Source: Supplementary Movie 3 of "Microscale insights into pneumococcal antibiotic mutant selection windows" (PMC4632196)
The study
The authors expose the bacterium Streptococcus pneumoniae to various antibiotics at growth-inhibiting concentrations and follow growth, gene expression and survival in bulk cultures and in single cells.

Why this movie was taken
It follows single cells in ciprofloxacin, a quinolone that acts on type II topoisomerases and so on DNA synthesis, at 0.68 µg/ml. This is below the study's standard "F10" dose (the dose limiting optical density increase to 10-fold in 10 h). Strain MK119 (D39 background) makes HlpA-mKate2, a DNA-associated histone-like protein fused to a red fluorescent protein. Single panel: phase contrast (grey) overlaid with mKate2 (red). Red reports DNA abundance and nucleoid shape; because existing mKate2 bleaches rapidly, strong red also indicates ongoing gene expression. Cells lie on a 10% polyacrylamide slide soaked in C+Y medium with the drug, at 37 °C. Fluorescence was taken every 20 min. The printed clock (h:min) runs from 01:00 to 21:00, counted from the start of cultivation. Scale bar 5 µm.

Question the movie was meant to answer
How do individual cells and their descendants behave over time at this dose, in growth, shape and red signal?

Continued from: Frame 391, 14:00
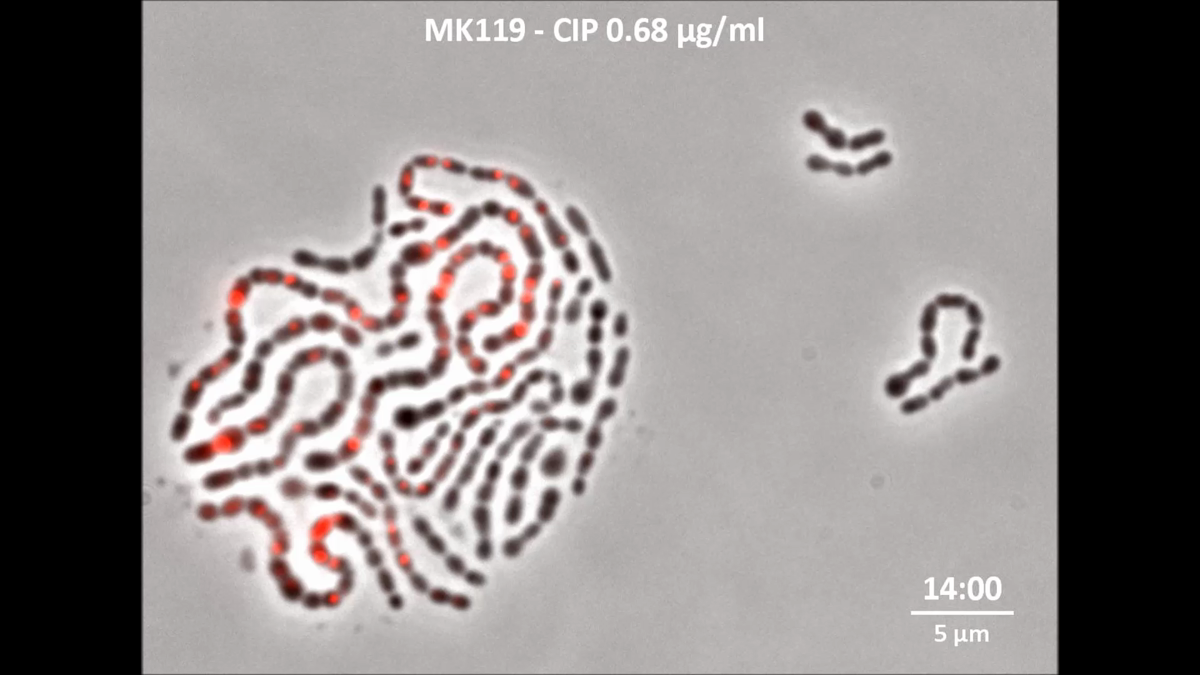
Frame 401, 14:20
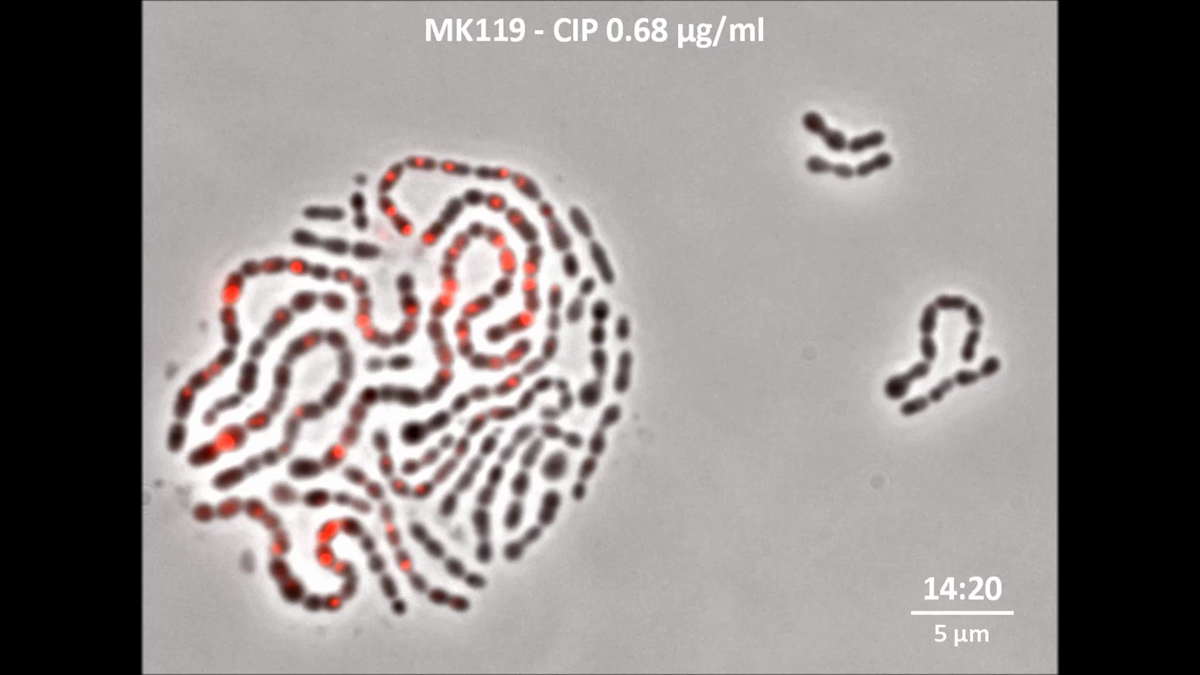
A large, delayed cell in a growing chain now appears to lyse, so ongoing growth and expression at this dose still do not guarantee survival. The broad, dark cell that joined two long, bending stretches at 14:00 is gone by 14:20. It leaves a pale patch with faint, diffuse HlpA-mKate2 signal, as expected if its contents escaped. Unresolved DNA damage followed by autolysin activity is a plausible cause, and growth stress may have helped rupture it, though 20-min sampling cannot order these events.

The break releases stored bending. One new end swings into a hook, while the other stays beside the gap with a bright nucleoid, so the neighbouring cells survive. The arrested chain nearby separates at its pale junction and its pieces rotate, probably passively.

The inner loop still grows: its second bend extends around the neighbouring chain's free end, with distinct nucleoids along it. The isolated groups remain arrested and intact.

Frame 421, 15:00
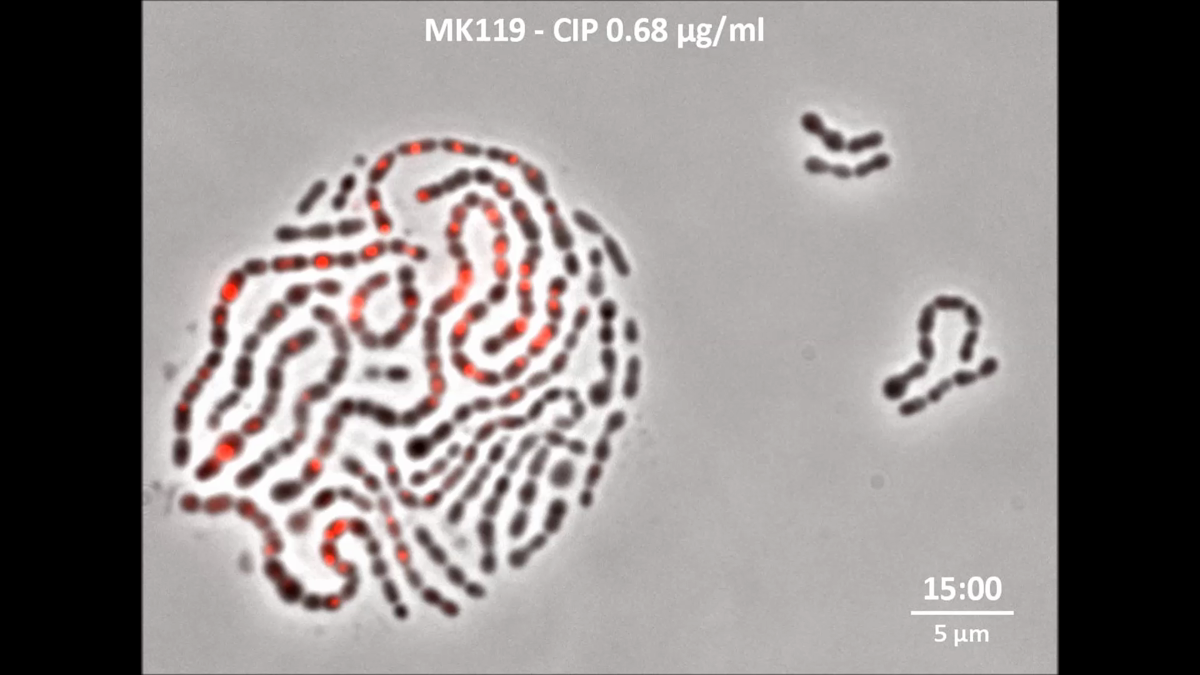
Chain growth and chain breakage now work together: wall synthesis builds up bending stress, and each break turns it into freedom to spread. By 14:40 two sharp bends have failed. The outer chain separates from the hook formed after the lysis; by 15:00 its new end has straightened into the vacated gap, while the hook curls into a nearly closed ring. The slender inner arch also parts at its crown, and its limbs slide apart. The cells beside both breaks stay dark, with HlpA-mKate2 still present, so junction splitting, probably aided by hydrolases, fits better than lysis.

The inner loop remains the fastest grower. Its second bend extends well past the neighbouring chain's end and back outward, carrying freshly bright, mostly separate nucleoids, so synthesis and segregation persist in drug.

The broad bright segment and the swollen cell at one edge still do not clearly resolve. Arrested chains are only pushed or rotated, and the isolated groups are unchanged.

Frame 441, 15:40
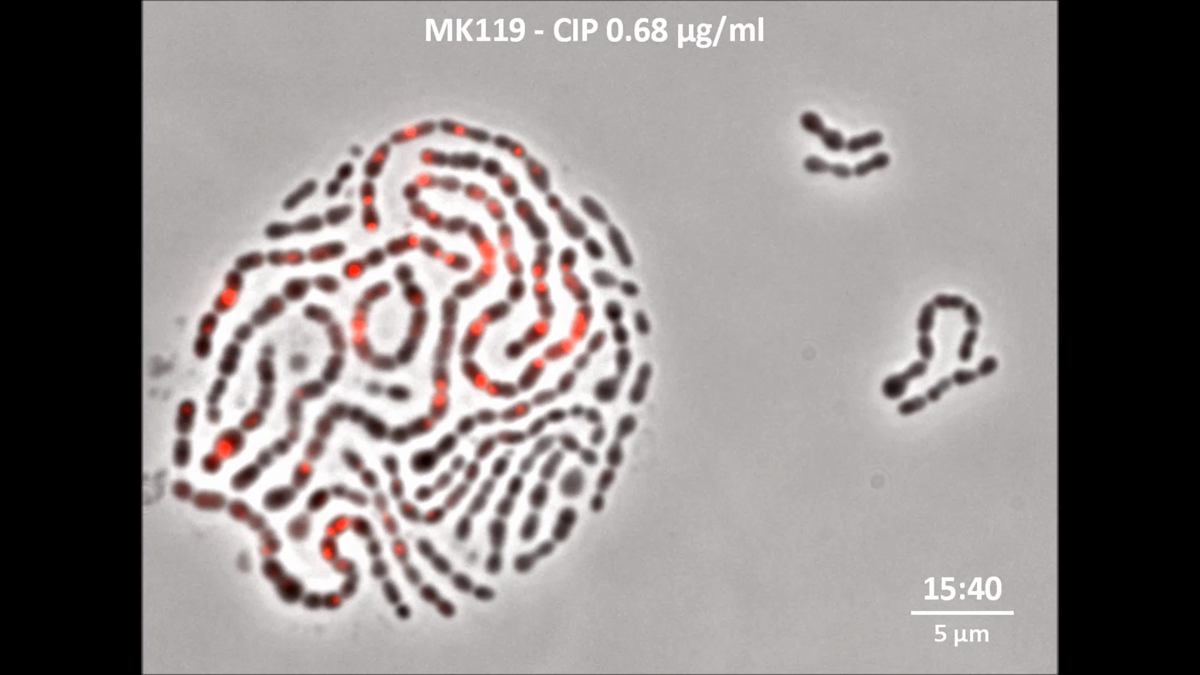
Growth and death continue within the same descendant population, so survival here is decided cell by cell. In one inner chain, the curved terminal cells are dark with weak HlpA-mKate2 at 15:00. They pale by 15:20, and by 15:40 only a small ghost remains. Loss of contents before collapse fits lysis, perhaps by autolysins after unrepaired DNA damage. The large, strongly labelled cell at that chain's other end persists undivided.

The fastest chain lengthens its hairpin until, between 15:20 and 15:40, the hairpin bends over into open space and folds sharply. Separate nucleoids along it suggest segregation continues. The nearly closed ring also elongates through growth.

The outer chain splits beside an intensely labelled cell, with dark cells on both sides, again favouring junction failure. A wider gap farther along the same chain, with more debris outside the colony, may instead mean lost cells. The isolated groups remain arrested and intact.

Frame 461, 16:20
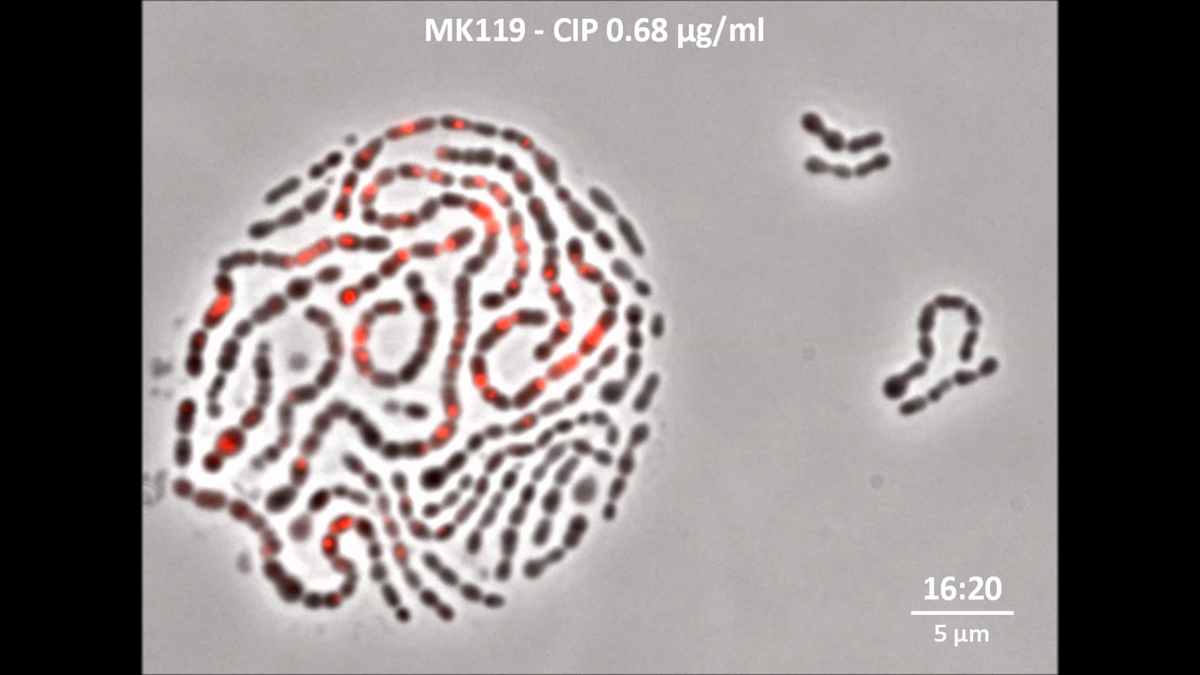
The fastest lineage keeps growing, and breakage again frees it to spread. By 16:00 it parts at the tight bend joining the hairpin to the inner C-shaped chain. Cells on both sides stay dark, so the junction probably split without lysis. The two new ends then separate and reorient, while the hairpin widens and pushes aside the free end of the outer arching chain. The bent chain to one side of the hairpin also extends into the space between its neighbours, with bright HlpA-mKate2 signal along it.

In the C-shaped chain, the intense signal at the outer bend resolves into two elongated bright stretches by 16:20, consistent with DNA partitioning there, though division is not clearly complete.

Death continues nearby. Near the swollen, strongly labelled cell at the edge, a dark terminal cell in another chain pales by 16:00 and leaves faint remnants, which suggests lysis. The swollen cell itself dims without dividing, perhaps because HlpA synthesis is declining. The isolated groups remain arrested and intact.

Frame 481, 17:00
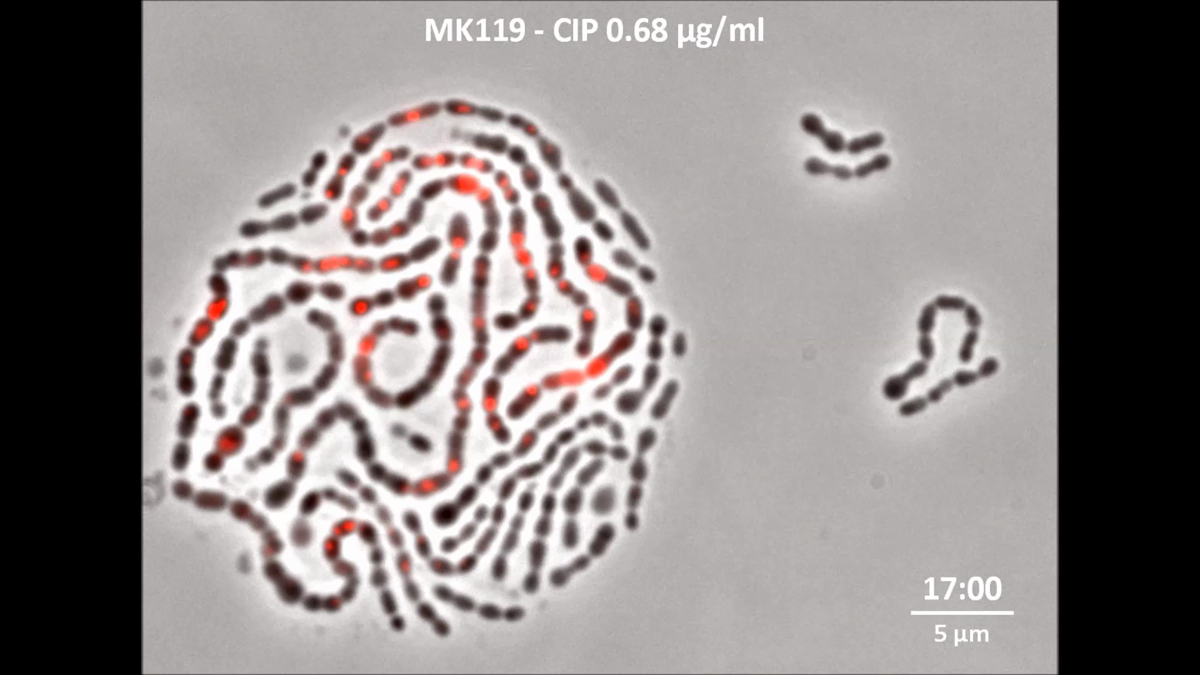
The growing chains keep adding cells and breaking under confinement, so the recovering lineage is now several shorter chains rather than a few long ones. By 16:40 the C-shaped chain parts at its lower bend and the hairpin at its upper limb. By 17:00 the inner chain with an intense HlpA-mKate2 focus at one end has split too, one piece swinging almost upright. Intact cells flank these breaks, favouring junction separation over lysis.

Synthesis continues: the slender central chain lengthens with distinct nucleoids, and the freed hairpin end curls inward with several foci while the other limb slides over it. Arrested chains on the far side are pushed outward.

Segregation still lags in places. The C-shaped chain's two bright stretches remain adjacent, so partitioning there is still incomplete. On the upright piece beneath the arch, the end cell broadens and turns paler between 16:20 and 17:00 while a bright focus stays at its base. It has probably begun to lose envelope integrity or dry mass, but it has not lysed. The isolated groups remain arrested and intact.

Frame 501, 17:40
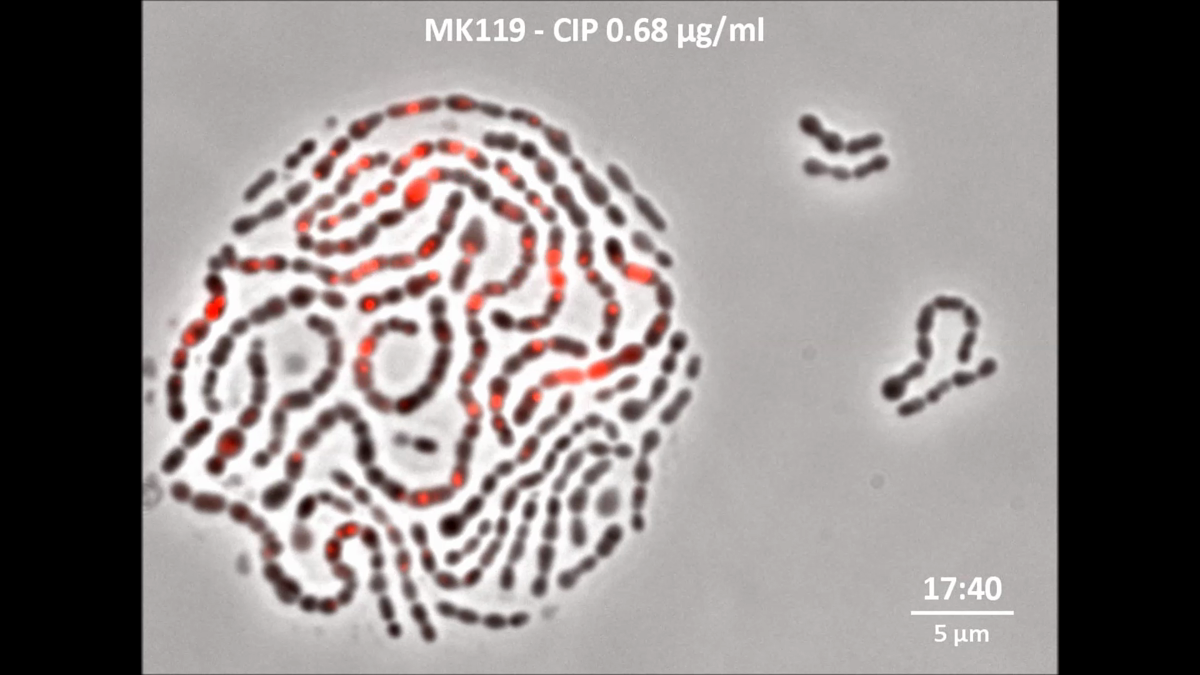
The slender central chain is still adding wall between neighbours that barely yield, so it buckles. It is almost straight at 17:00, kinks at a brightly labelled cell by 17:20, and forms a pronounced S by 17:40. Its cells stay short and joined, with HlpA-mKate2 foci along it. The upper hairpin also extends toward the colony edge, with several separate foci, consistent with continued chromosome partitioning despite ciprofloxacin. The large, intensely labelled cell in the arch is carried along between dividing chain-mates and becomes rounder without dividing itself, so its block remains local.

The pale end cell of the upright piece beneath the arch does not vanish. It swells further, and its focus becomes diffuse by 17:40, probably as its envelope weakens. In the chain that lost its dark end cell near the swollen marginal cell, the next pale end cell fades and is gone by 17:40, so death there moves inward.

At the left margin, the growing chain lengthens past a dark fragment that had already been cut off from it, and tips the fragment's near end toward the colony interior, a passive displacement.

The C-shaped chain's two bright stretches remain adjacent and unresolved, and the isolated groups remain arrested and intact.

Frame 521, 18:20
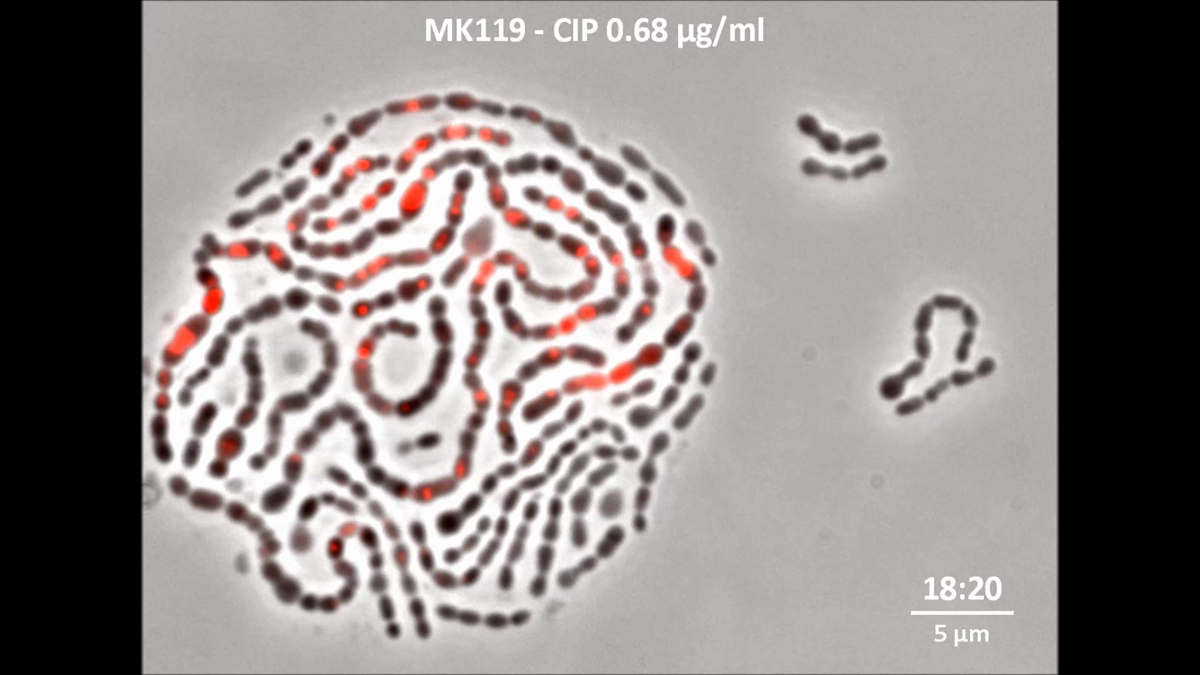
The slender central chain keeps adding wall, and its S-bend deepens into a long, rounded loop by 18:20. The loop pushes the hooked chain beside it and the outer chains toward the colony margin, which bulges. Separate HlpA-mKate2 foci along the loop suggest that chromosome partitioning still keeps pace with division. An arching chain near the margin parts by 18:00 between intact cells and its ends slide apart, as in the earlier junction separations.

A long-watched lineage now fails. The broad bright segment has faded steadily since 12:20 and has constricted into a few cells with separate foci, so some division did occur. By 18:20 its crest cell pales to a diffuse patch, probably losing its contents, while the cells on either side stay dark.

Division delay also appears anew: in the left marginal chain two cells brighten, and one clearly widens by 18:20. Continued HlpA synthesis without timely division would explain this, perhaps after fresh DNA damage. Conversely, the broad labelled cell near the opposite margin becomes two-lobed, possibly resolving its DNA.

The swollen end cell in the central short chain grows larger and paler with diffuse signal, and a cell in a displaced outer chain pales too. The C-shaped chain's bright stretches stay adjacent; the isolated groups remain arrested.

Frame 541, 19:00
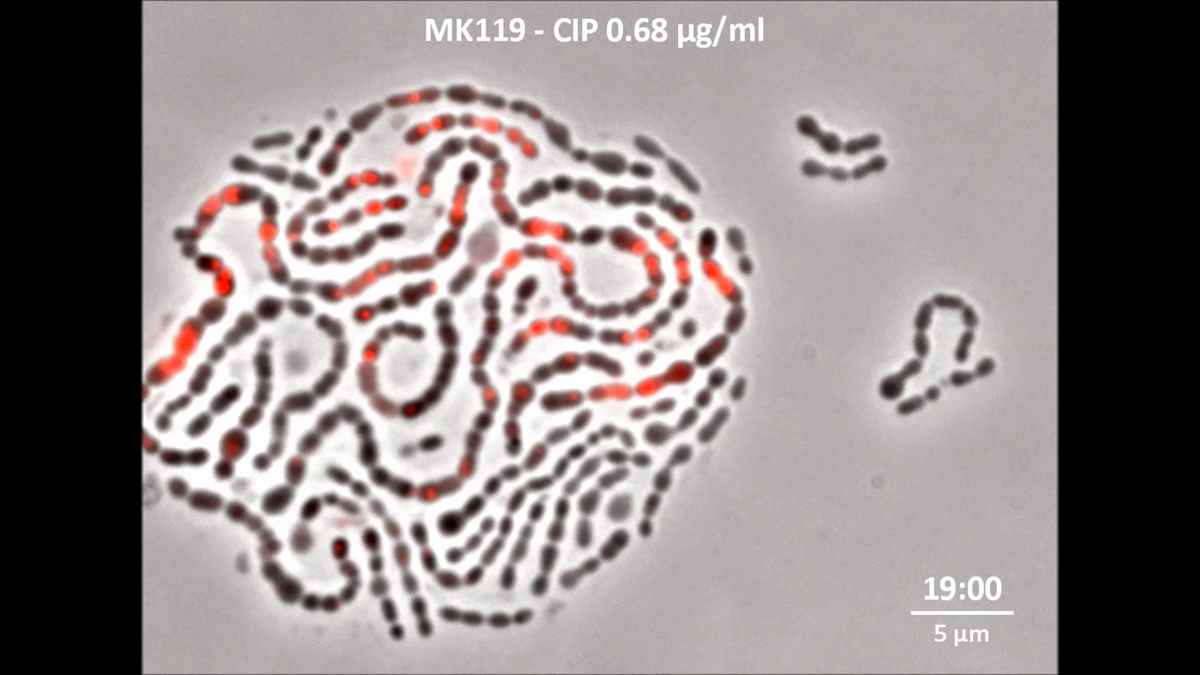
Lysis now claims several cells while the most active chains keep growing, so the balance in drug is still being struck cell by cell. The large, intensely labelled arch cell, which had rounded without dividing, is gone by 18:40. It leaves a diffuse patch of HlpA-mKate2 that fades by 19:00, as expected if its envelope failed and its contents escaped; long-blocked division probably ended in autolysin-driven lysis. The crest cell of the former broad bright segment is also lost by 18:40. It leaves faint labelled residue and a gap between two dark cells that remain, so recovery of that segment ended in loss of at least one cell. The pale cell in the displaced outer chain also vanishes, and the fragment beyond it is breaking up by 19:00. The hooked chain's inner end leaves debris too. One cell in the isolated loop pales and is lost, so arrest there is no longer uniformly intact.

The central chain's loop widens and pushes the margin outward, with bright nucleoids along it. The left marginal chain arches outward, and its widened cell elongates into several labelled lobes, suggesting partial relief of its block. The C-shaped chain's bright stretches look more subdivided, but separation is incomplete.

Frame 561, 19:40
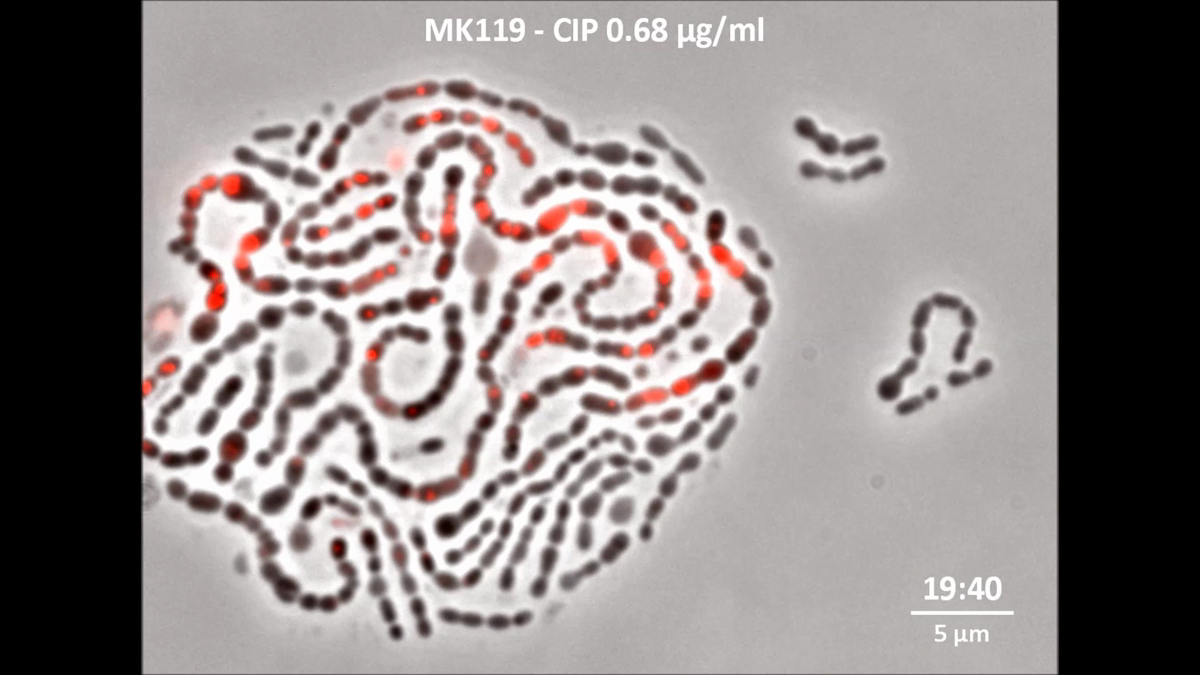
Lysis removes another long-delayed cell: the widened, lobed cell in the left marginal chain is gone by 19:20, leaving a diffuse HlpA-mKate2 patch and a free chain end. I read its lobing at 19:00 as partial relief of its block; its loss shows that any relief did not save it. Persistent DNA damage followed by autolysis is plausible. Farther along the same chain, another brightly labelled cell rounds and swells by 19:40, probably a fresh division delay.

Cells that were neither swollen nor bright die too. In an interior chain beside the pale swollen cell, a dim, constricted pair present at 19:00 is gone by 19:20. It leaves small labelled remnants between two free ends, so lysis fits better than junction separation. A pale chain-end cell elsewhere in the interior also breaks down to residue.

The growing inner loop keeps lengthening and buckles inward into a tight fold, while surrounding chains push the margin outward. Separate foci along it suggest that segregation persists, but a labelled cell in the adjoining chain broadens by 19:40, so division lags locally.

The pale swollen central cell persists as a teardrop-shaped ghost. The isolated groups show no further growth.

